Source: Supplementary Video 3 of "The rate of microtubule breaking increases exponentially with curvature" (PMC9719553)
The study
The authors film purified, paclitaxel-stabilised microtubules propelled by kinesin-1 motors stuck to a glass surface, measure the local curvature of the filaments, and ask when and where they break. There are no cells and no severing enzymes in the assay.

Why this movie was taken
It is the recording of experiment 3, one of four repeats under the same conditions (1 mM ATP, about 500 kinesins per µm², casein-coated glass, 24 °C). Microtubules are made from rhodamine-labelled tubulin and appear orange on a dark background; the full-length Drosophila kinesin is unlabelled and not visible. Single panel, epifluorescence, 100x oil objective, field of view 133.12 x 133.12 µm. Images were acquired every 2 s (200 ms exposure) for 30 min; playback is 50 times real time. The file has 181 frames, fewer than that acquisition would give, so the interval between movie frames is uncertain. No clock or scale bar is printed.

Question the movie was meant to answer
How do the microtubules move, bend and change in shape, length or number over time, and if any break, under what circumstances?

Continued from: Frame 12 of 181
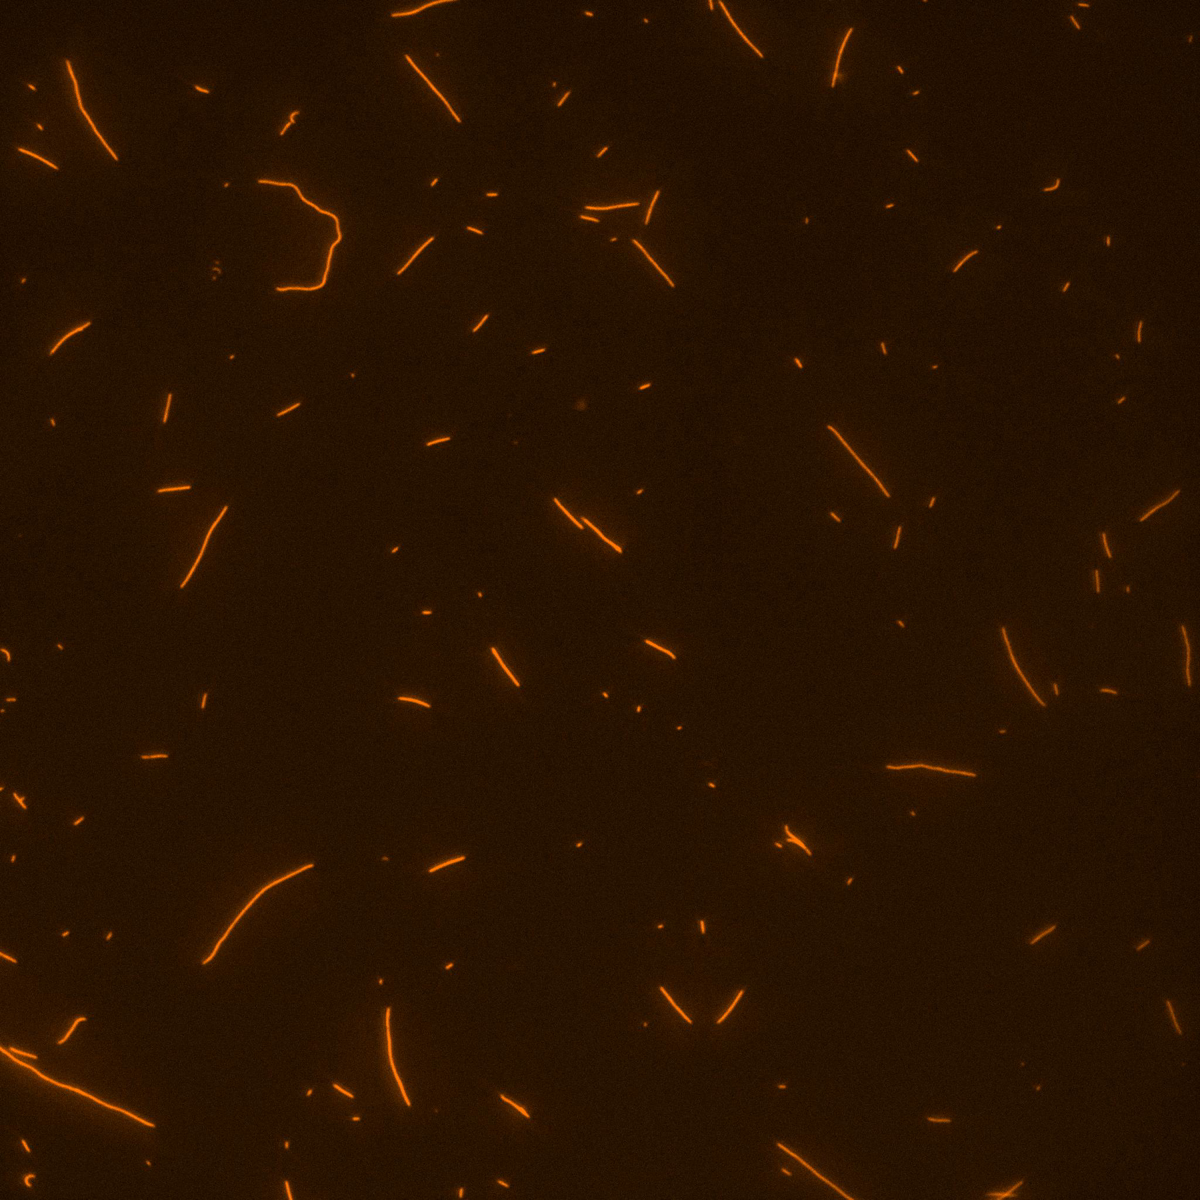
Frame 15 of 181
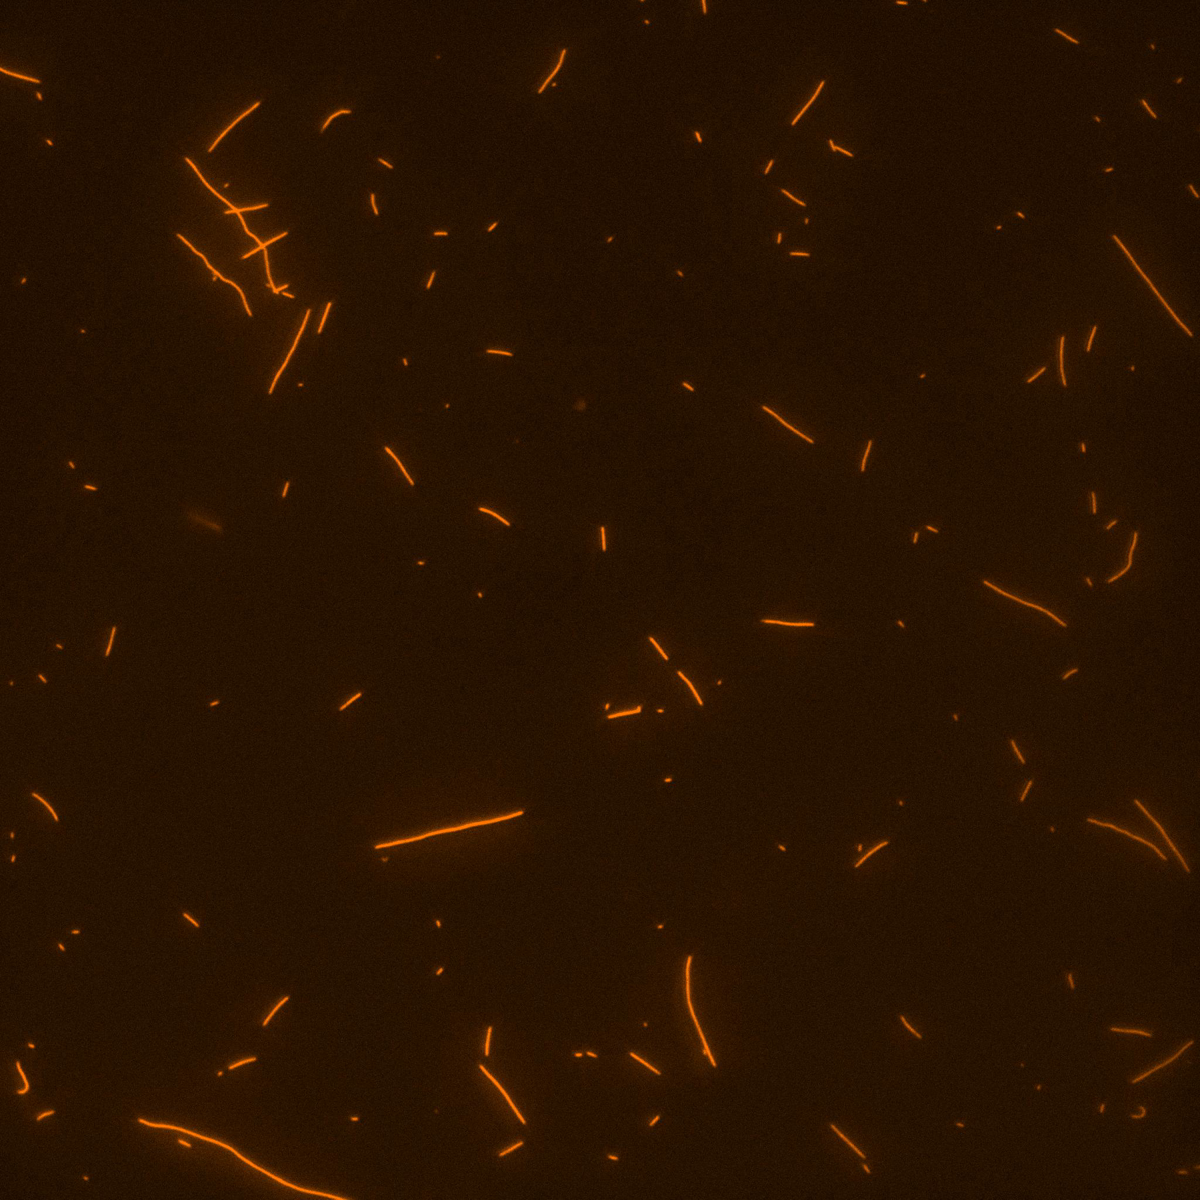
The kinesins have very probably broken the longest microtubule at a sharp turn, between frames 12 and 13. Within that one frame its minus-end tip swings round from its previous heading, the lattice just behind buckles into small waves, and a separate piece of 4.0 µm appears ahead on the turned path. The waves show compression as the motors keep pushing. The parent falls from 22.7 to 18.0 µm, so the lengths nearly add up, and no neighbour was close enough to supply the piece by gliding. Landing from solution is an unlikely coincidence.

A tiny stuck speck also appears at the turn, where there was none before, and stays as the parent slides past. As at the earlier hairpin, this points to a tip caught on the glass while the motors behind kept feeding length in.

The motors carry the two pieces away on separate paths at about 8 µm per movie frame, so the new ends remain mobile. The parent then passes the same turn without further clear loss. A tight turn alone need not sever the lattice: pinning, compression or a weak lattice site may also be needed. Another filament of about 26 µm glides through gentle curves without visible breakage.

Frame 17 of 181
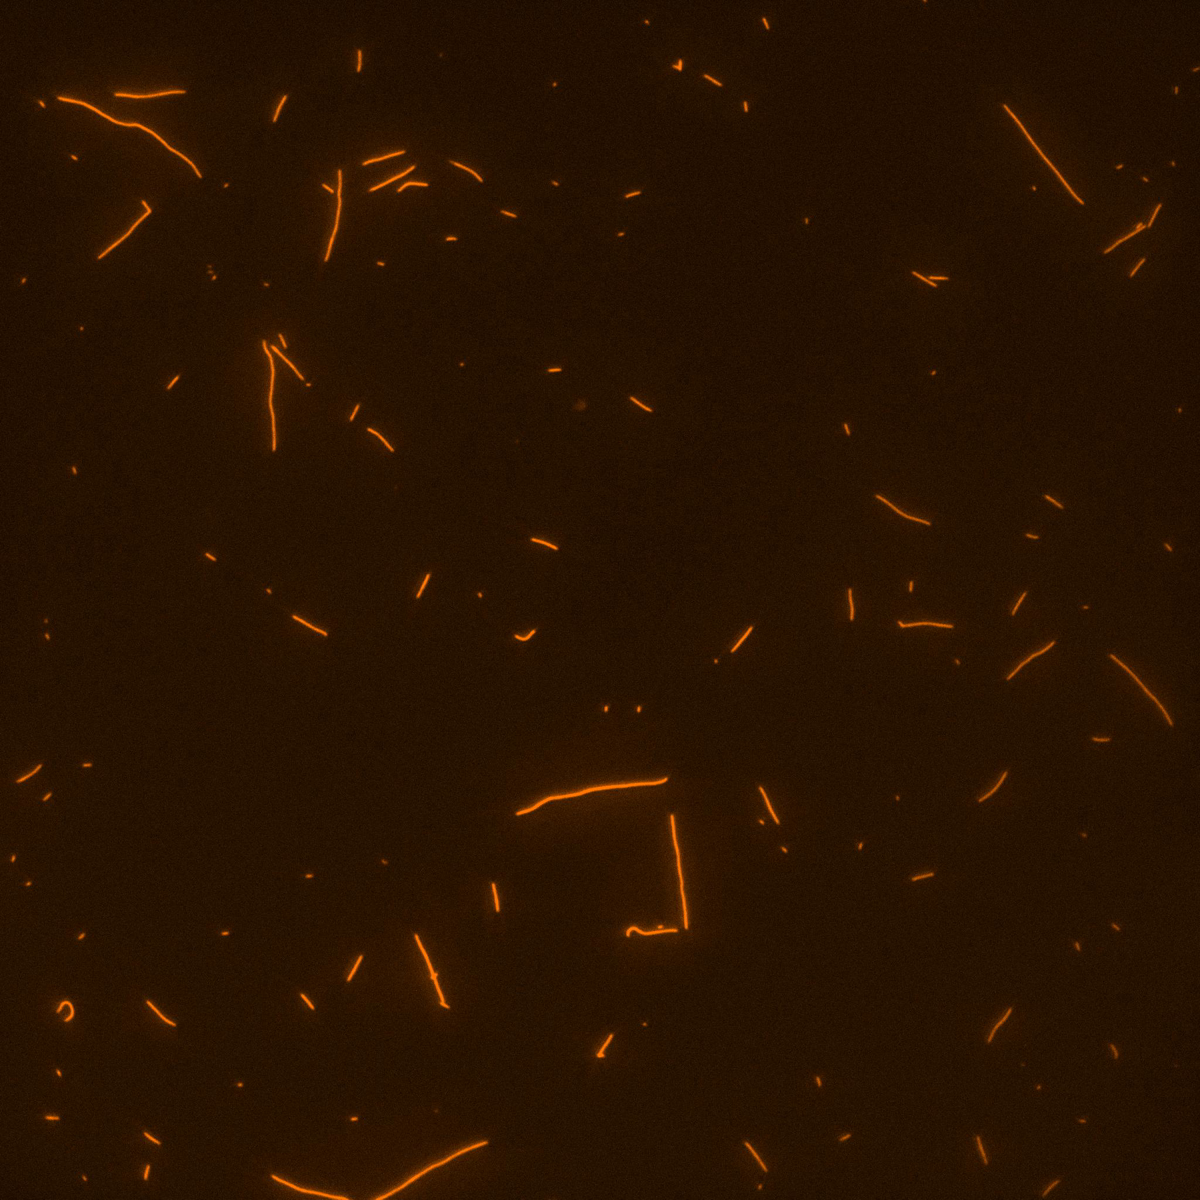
The kinesins keep pulling the filaments through bends and crossings, and I see no clear break. The 18 µm parent holds its length as its new trailing end clears the crowd, so the earlier damage is not spreading or eroding the lattice detectably. The stuck speck it left at the turn is still there. A 7-8 µm filament crosses it without cutting it. The 26 µm microtubule rounds a broad bend at about its full length, and a sharply bent one of 6.5 µm straightens as it glides over another.

One event mimics breakage: a hooked piece of about 6 µm appears beside the tail of a 12.5 µm microtubule, forming an L. The longer filament has lost no length and no neighbour was within reach, so the piece probably landed from solution. A blurred filament seen out of focus earlier shows that free ones exist. The contrast with the frame 12-13 event is useful: there the parent shortened by the length of the new piece, here nothing did.

A short hooked filament travels while curling into a horseshoe of about 0.8 µm radius, compatible with a lasting lattice distortion.

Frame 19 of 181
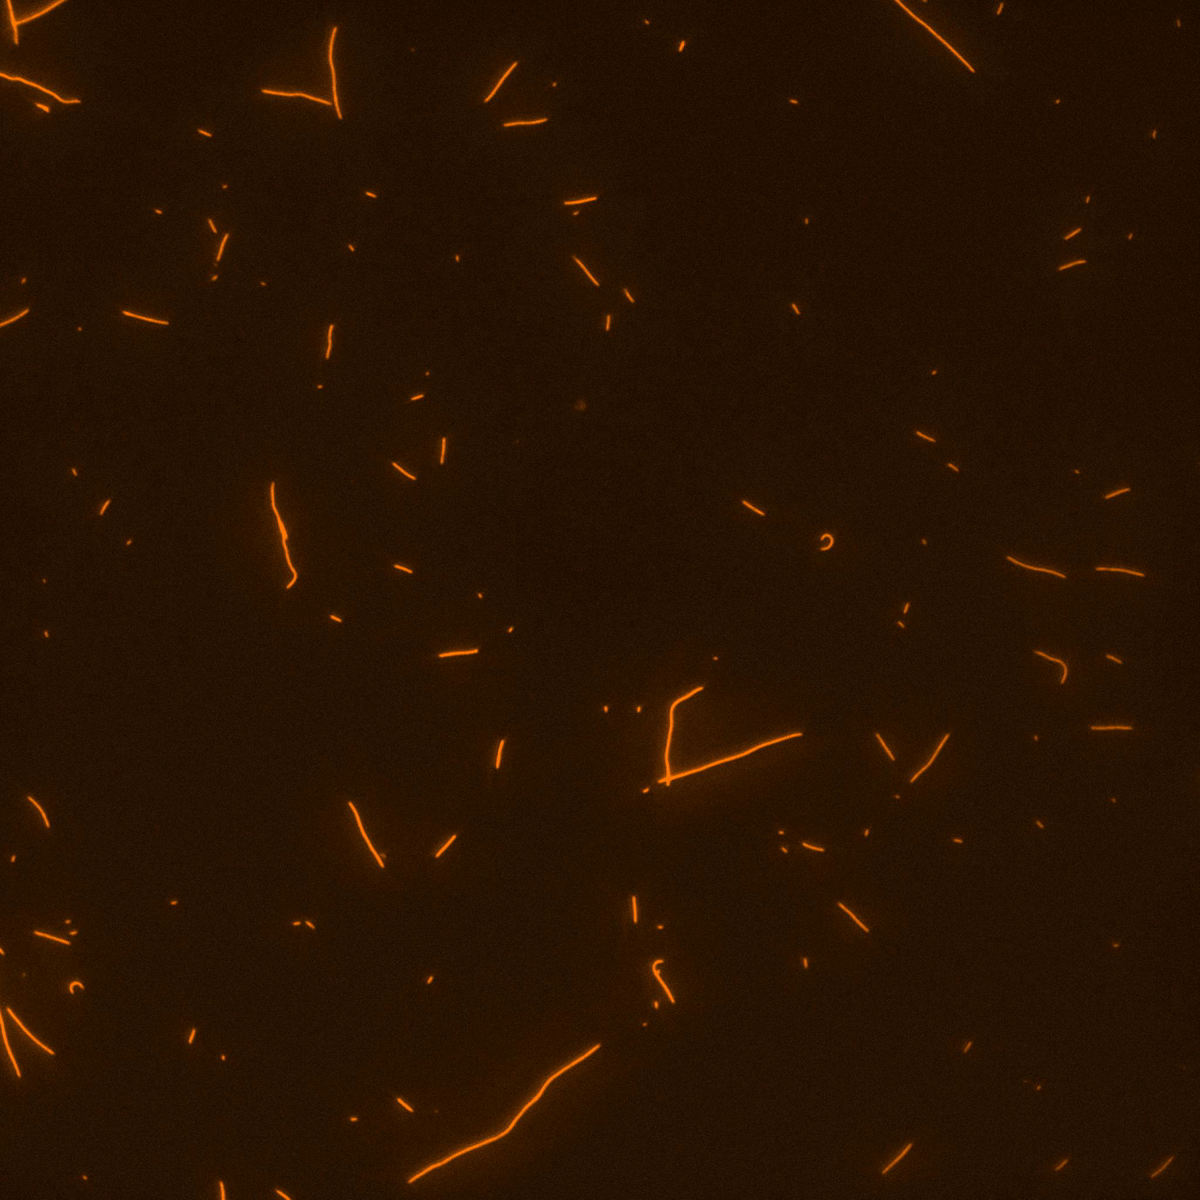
The kinesins drive bending in both directions without a clear break. A roughly 3 µm filament, straight while gliding, curls within one movie frame into a horseshoe of about 0.8 µm radius; a neighbouring kinked one straightens. Tight curls can therefore form quickly, so lasting lattice distortion is not needed to explain every one. A tip snagged by a defective motor is a plausible cause.

Microtubules of about 17 and 12.5 µm cross and separate at essentially full length. The shorter one's leading tip then turns about 55°, well past the crossing, so thermal wandering of the tip is more likely than collision. A speck near the longer one's tail lay under its middle one frame earlier, so it is not a shed end. The 26 µm filament clears its broad bend intact.

The suspected newcomer, still about 6 µm, shifts only 3–4 µm per frame while its hook reorients, suggesting partial tethering. The 18 µm parent is leaving the field, so its shorter visible length is not breakage.

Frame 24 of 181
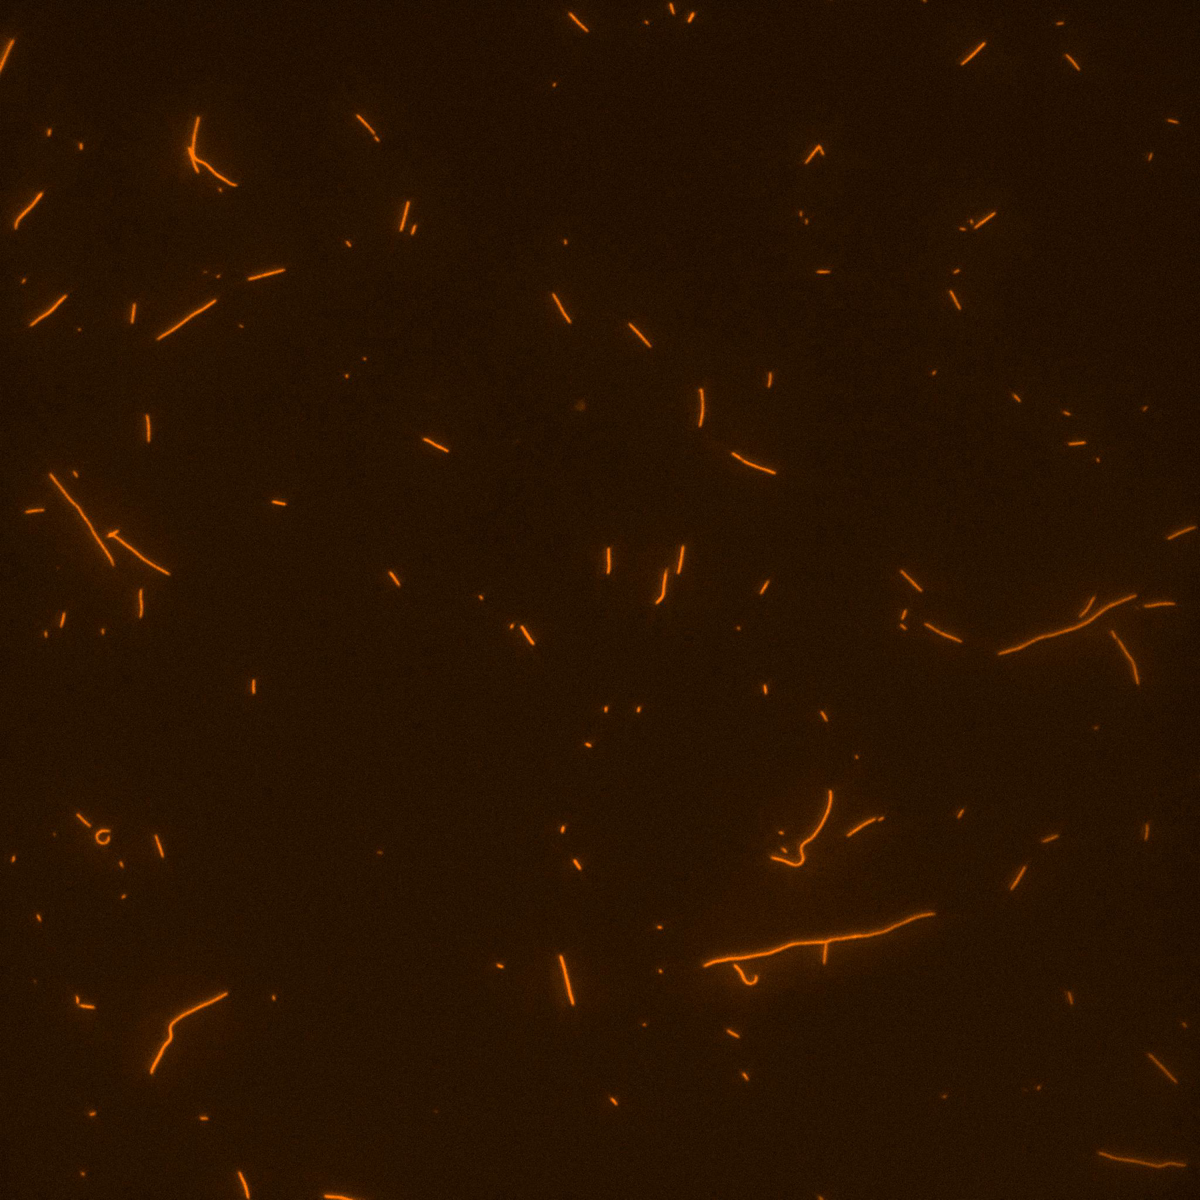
The kinesins put several microtubules through sharp turns without a clear break, so strong bending still usually ends in recovery. A 10 µm filament loops back on itself near the field edge, and one of about 13 µm folds into a tight hook and then largely straightens; both keep their length. The 12.5 µm microtubule turns repeatedly. Its leading part now buckles into a bend of roughly 1 µm radius beside two immobile specks while its tail still advances 7–8 µm per frame, so those specks may be obstructing the tip. It too is still intact.

The 16.5 and 26 µm filaments also keep their length through crossings. A 4 µm filament curls into a hook after crossing the 26 µm one, and a shorter piece meets the latter from the opposite side; both approached independently, so neither is a fragment. The suspected newcomer straightens and reaches full speed, so any tethering was brief. A long-lived horseshoe probably opens into an L, suggesting that such curls can also relax.

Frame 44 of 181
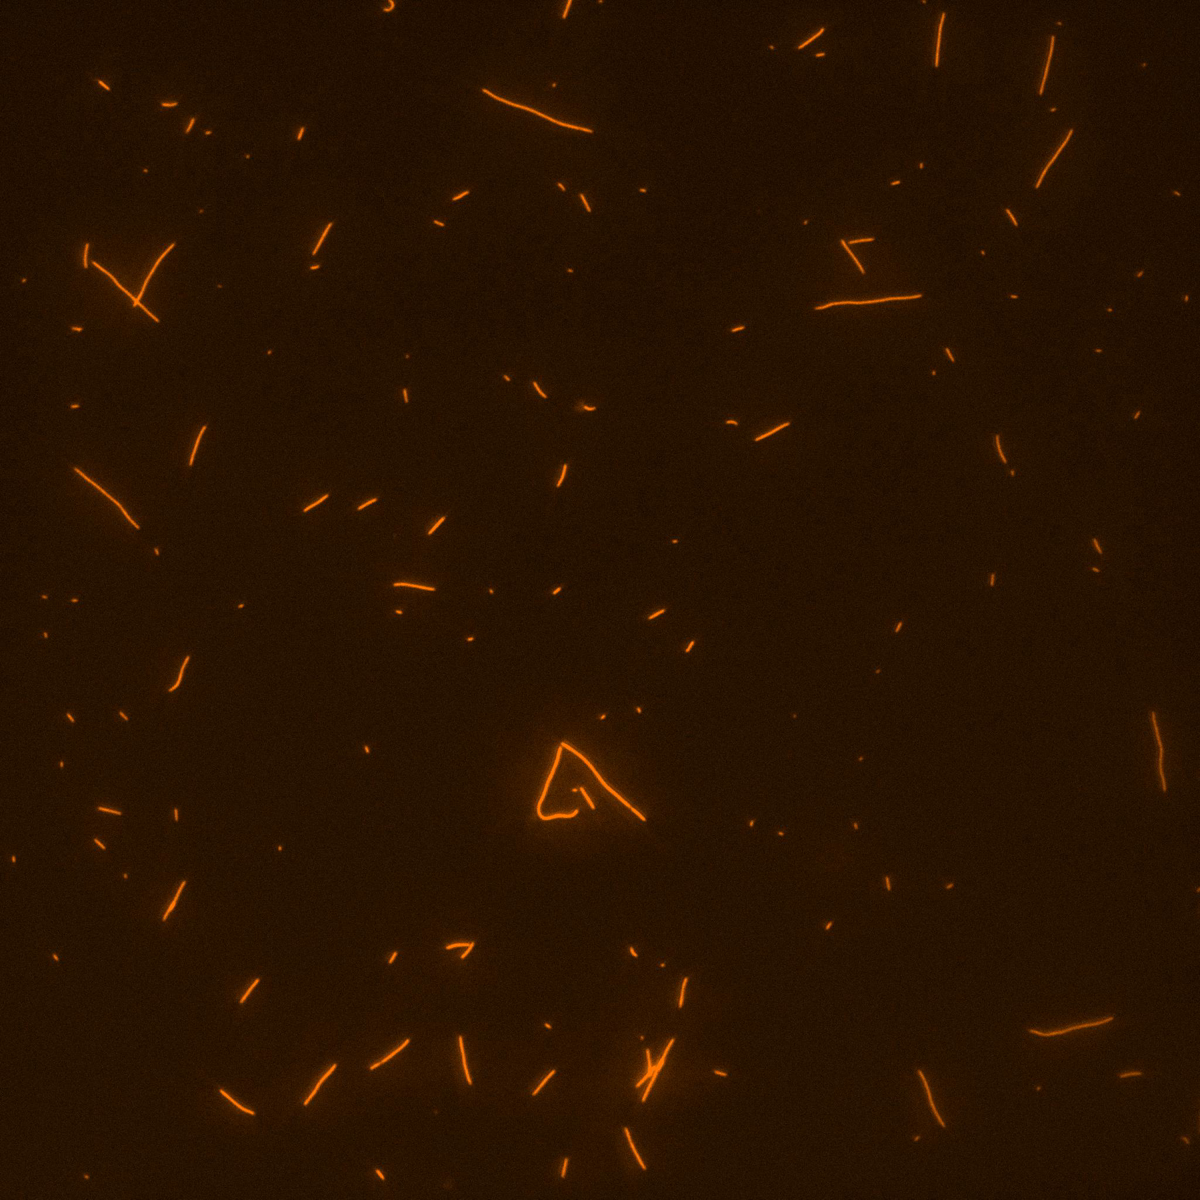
The kinesins keep turning and straightening microtubules, but turnover now limits what can be inferred about breakage. At 8 µm per movie frame, a freely gliding filament could travel about 160 µm over this interval, more than the field width, so most lengths cannot be matched. The 26 µm filament glides toward the field edge still apparently whole, and its later absence is not breakage.

The 12.5 µm filament buckled beside two specks frees itself and glides on straight at 12.5 µm. The specks stay fixed, as expected for stuck pieces. Another filament coils its end into a loop of about 1 µm radius without visibly snapping.

A striking triangle now has a total contour near 25 µm, with a short piece inside it. It is not one sharply bent lattice: one frame earlier two separate filaments of about 12 µm were gliding toward each other, and they now meet tip to tip. One has made sharp turns on the way, and keeps its length. The inner piece also approached separately, so it is not a fragment.

